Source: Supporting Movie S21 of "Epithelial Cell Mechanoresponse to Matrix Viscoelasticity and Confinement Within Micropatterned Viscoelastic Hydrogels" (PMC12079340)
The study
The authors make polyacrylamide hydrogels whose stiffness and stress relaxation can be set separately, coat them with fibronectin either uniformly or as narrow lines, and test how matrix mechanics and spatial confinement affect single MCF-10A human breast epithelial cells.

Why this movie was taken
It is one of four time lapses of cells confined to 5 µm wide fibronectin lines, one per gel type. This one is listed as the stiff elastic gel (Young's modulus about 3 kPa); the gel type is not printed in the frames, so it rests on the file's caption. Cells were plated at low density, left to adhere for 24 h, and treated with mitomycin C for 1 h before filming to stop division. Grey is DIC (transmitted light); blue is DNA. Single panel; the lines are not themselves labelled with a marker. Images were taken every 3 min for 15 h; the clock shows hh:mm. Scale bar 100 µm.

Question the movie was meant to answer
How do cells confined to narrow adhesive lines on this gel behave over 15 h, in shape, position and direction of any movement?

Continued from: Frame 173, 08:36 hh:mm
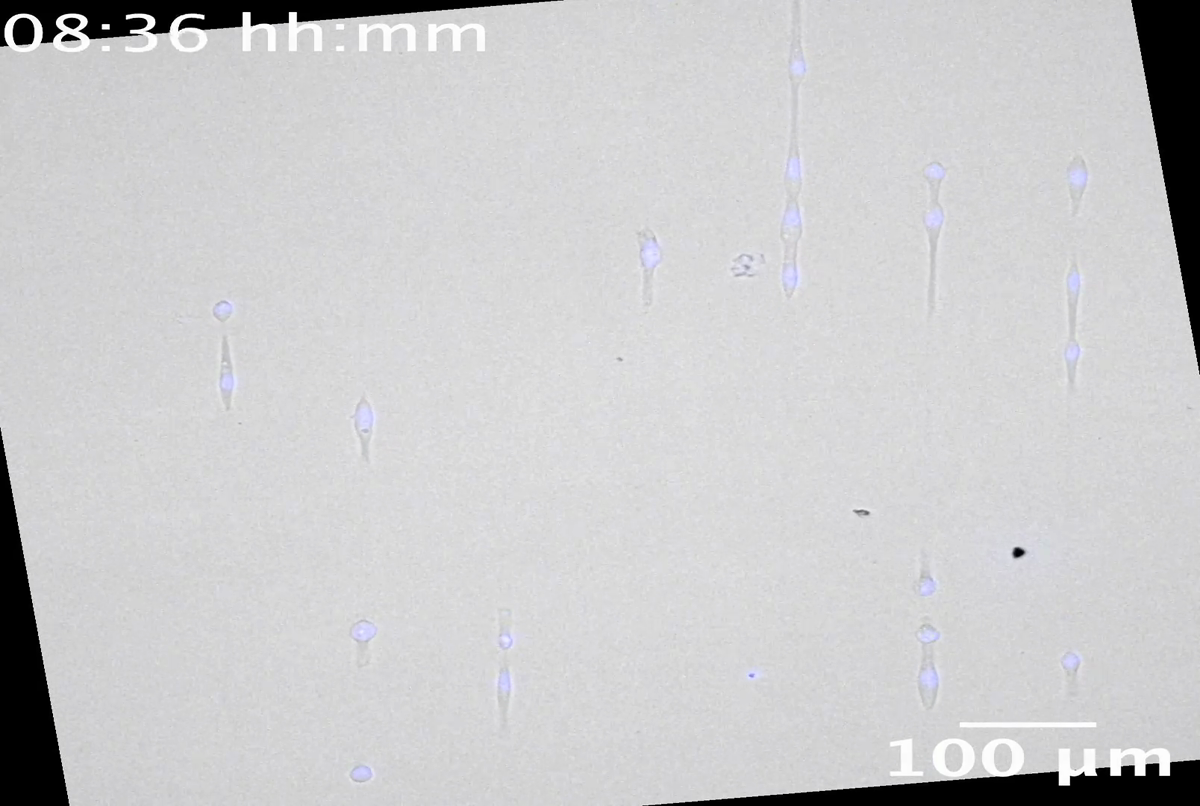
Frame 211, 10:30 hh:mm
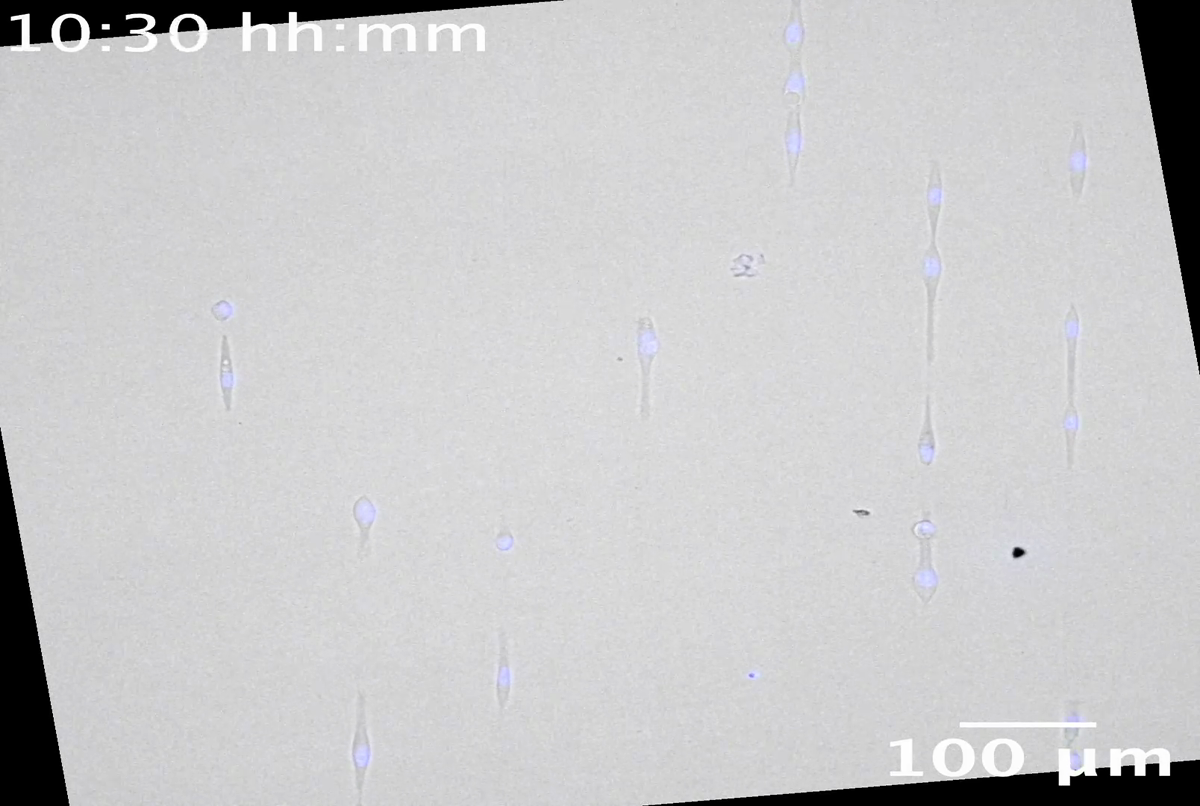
Contact again sorts cells into trains, reversals and standoffs. In the former crowded column, the lower three cells migrate about 150 µm together at roughly 1.3 µm/min with spacing almost unchanged, closing on the cell ahead. Shared polarity lets touching cells follow rather than repel; whether junctions couple them is unresolved.

Two cells on another line meet head-on: the one that had advanced about 80 µm keeps going, the other backs out of view, and the first then stops and stretches at both ends. Lost contact apparently does not sustain its polarity.

A third cell travels about 130 µm toward a stretched pair, then slows to near 0.4 µm/min while a visible gap remains; its thin tip may already be touching. That pair's nuclei close to about 41 µm, then spread to 78 µm, so stretch is reversible both ways.

The second daughters separate to about 146 µm, mainly because one leaves in bursts while its sister stays. The first daughters continue the same way, now about 103 µm apart.

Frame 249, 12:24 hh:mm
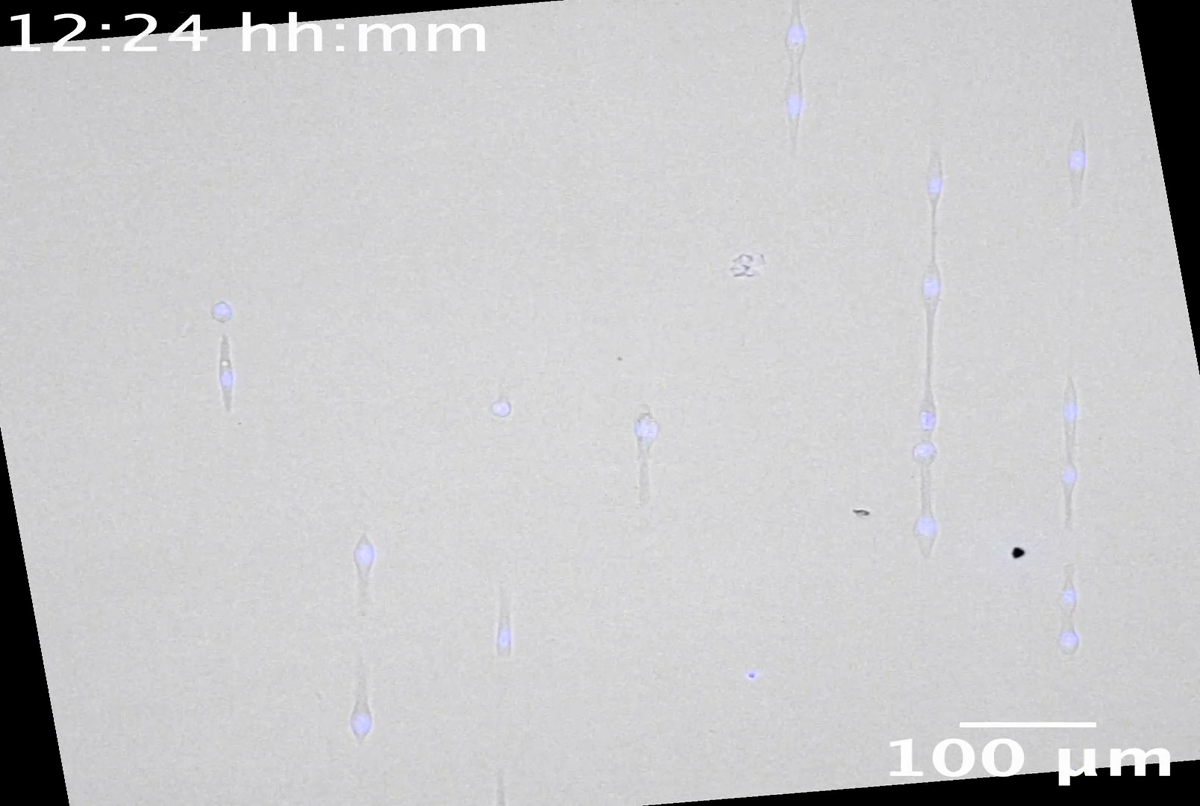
Contact here produces jamming rather than repulsion. The cell that had slowed before the stretched pair meets the pair's long process and stops by about 11:27, after another 35 µm. The round cell behind catches up and halts too, about 33 µm away, while the last cell slows, leaving five cells in one chain. Instead of retreating, the pair's nearer nucleus shifts about 22 µm toward the arrival, widening the pair to 110 µm; traction through newly formed junctions could explain this, though the cell's own protrusion could too.

The first daughters close from about 103 to 71 µm apart as the rear one catches up, so they are not simply repelling each other. A second pair now approaches them head-on at 1.2 µm/min, without visible contact yet.

Open track again supports persistence: the mobile second daughter covers about 146 µm, while its sister creeps 43 µm the same way. Another cell travels about 96 µm with its long process leading. The far-left pair remains parked.

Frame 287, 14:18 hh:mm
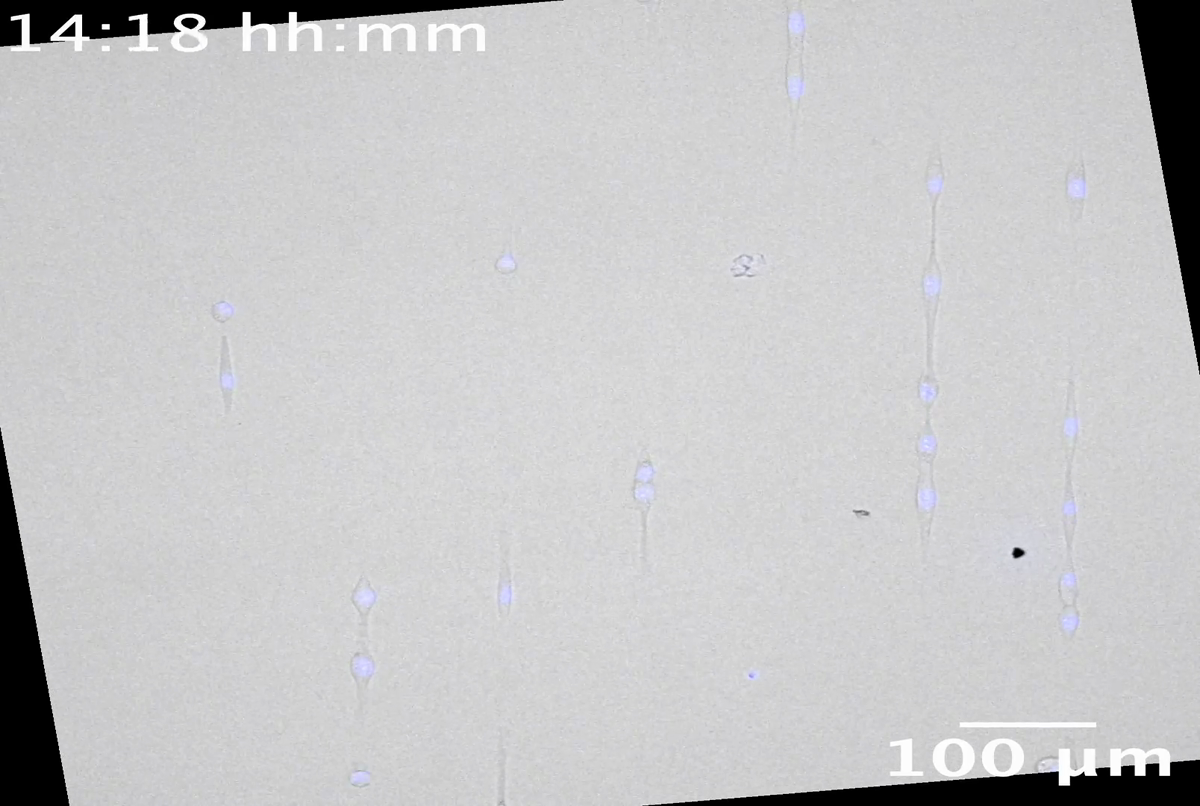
Two head-on meetings now end in stalling and small retreats instead of the longer reversals seen earlier. The pair approaching the first daughters closes the facing nuclei from about 130 to 60 µm by 13:21, their processes touching on the way; both sides stall, then its leader backs up about 19 µm. The far daughter also retreats, stretching the daughters to about 92 µm. On another line, a cell advancing at about 0.9 µm/min slows once facing processes meet, then reverses about 10 µm, while its opponent creeps on. Weak contact repulsion fits both, though failed protrusion against a blocked track could too.

The five-cell chain is not fully jammed, as I suggested: the arrival and last cell each creep about 31 µm, evening the rear spacing to 55–60 µm, perhaps through balanced traction.

The mobile second daughter covers another 160 µm at about 1.4 µm/min on open track. Elsewhere, one migrating body resolves into two nuclei without rounding or losing its process. Its DNA already spanned about 45 µm when it entered hours ago, roughly twice a single nucleus, so overlapping cells are likelier than a division; a binucleate cell remains possible.

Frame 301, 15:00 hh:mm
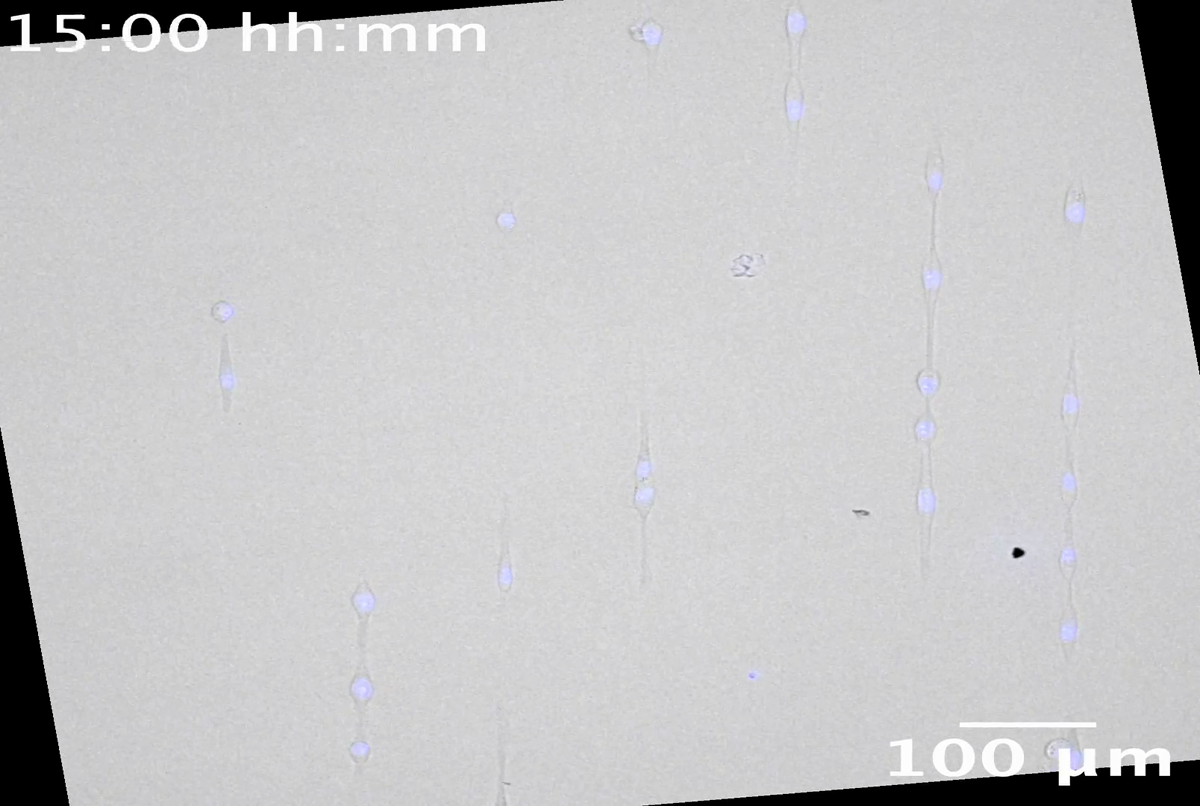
The standoff around the first daughters breaks up: both daughters retreat together by about 25 µm, while the opposing leader resumes advancing by a similar distance, so the facing nuclei stay roughly 80 µm apart. The leader's follower creeps the opposite way, stretching that pair from about 47 to 83 µm. Contact repulsion would explain the retreat, but pushing remains possible.

A new head-on meeting reverses one partner: a lone cell advances about 45 µm at 1.7 µm/min until 14:45, then backs up roughly 12 µm as its opponent keeps coming.

The body with two nuclei shows a cleft and extends a second, opposite process, favouring two cells over a binucleate one. In the five-cell chain, the fourth cell moves about 16 µm forward while the last stays, undoing the even spacing. A rounded cell on open track covers about 45 µm, while the far-left pair remains parked.

Over 15 h, this track guides movement along one axis, but direction stays reversible and depends strongly on neighbours.

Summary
MCF-10A cells on 5 µm fibronectin lines can anchor only along the track, so protrusion, adhesion and presumably myosin traction act along one axis. A cell with both ends anchored stretches in place, and one that releases an end can travel. At 00:00 spindles and round cells already marked the lines, and by 00:27 several were migrating at about 1–1.5 µm/min. The first contact-linked reversal came by about 00:36; between then and 02:06 cells withdrew arms and trains split, and a cell that had let go of one arm by 01:03 then ran about 95 µm toward the other. Two cells divided despite mitomycin C, the first with two bodies by 03:00 (two nuclei clear at 04:12) and the second between 07:21 and 07:57. Through 06:42–10:30 cells on open track ran persistently for about 150 µm, while encounters produced reversals, trains or stretched pairs. By 12:24 a five-cell chain had largely stalled, and from 14:18 to 15:00 head-on meetings ended in standoffs and short retreats. The far-left pair stayed local throughout: one cell hardly moved and its spindle partner shifted only about 20–35 µm back and forth. A live cell crawled out of a ragged clump between tracks and onto the line at about 05:00.

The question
Partly answered. Shape: cells alternate between compact bodies, often with one process, and spindles reaching about 140–160 µm (00:00, 02:06); neighbours can also stretch into chains (06:42, 15:00). Position: cells stay on their lines, some travelling 150 µm or more while others barely move (compare the far-left pair at 00:00 and 15:00). Direction: movement is along the line, either way, mostly 0.9–3 µm/min. It is persistent on open track (08:36, 12:24) but reversible, often after contact (02:06, 06:42). These distances allow for the picture being stretched about 1.5-fold across the tracks, which makes the horizontal scale bar understate movement along them. What the stiff elastic gel contributes cannot be judged: there is no other gel or unconfined control here, the gel type rests on the caption, and crowding confounds single-cell behaviour.

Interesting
1. Contact has several outcomes: one-sided reversal (02:06, 06:42), following in trains (10:30) or stalling (12:24); no cell clearly passes another. Reversal, sticking, chaining and walking past are the outcomes described for other cells on stripes, and a model obtains all four by changing adhesion and repolarisation strength [PMC5161303]. Relative polarity at contact might decide between repulsion and junctional coupling here. I am fairly sure the outcomes vary, but not why; spontaneous reversal and pushing remain possible. Test by comparing reversal rates of isolated and colliding cells, with E-cadherin blocking and a Rac activity reporter.

2. Two cells divided despite mitomycin C, and the second pair of daughters then differed: one migrated far while its sister largely stayed or crept (10:30–14:18). Division is very likely; incomplete block is probable, and inherited asymmetry is speculative. Test with EdU and phospho-histone H3 staining, a dose series and tracking of many sister pairs.

3. Stretch and travel seem to trade off: travelling cells are often compact, and stretched ones often park. Balanced traction could hold them until one end fails. Confidence is moderate, because some long cells migrate. Test by correlating length with speed, with traction microscopy, paxillin imaging and myosin inhibition.

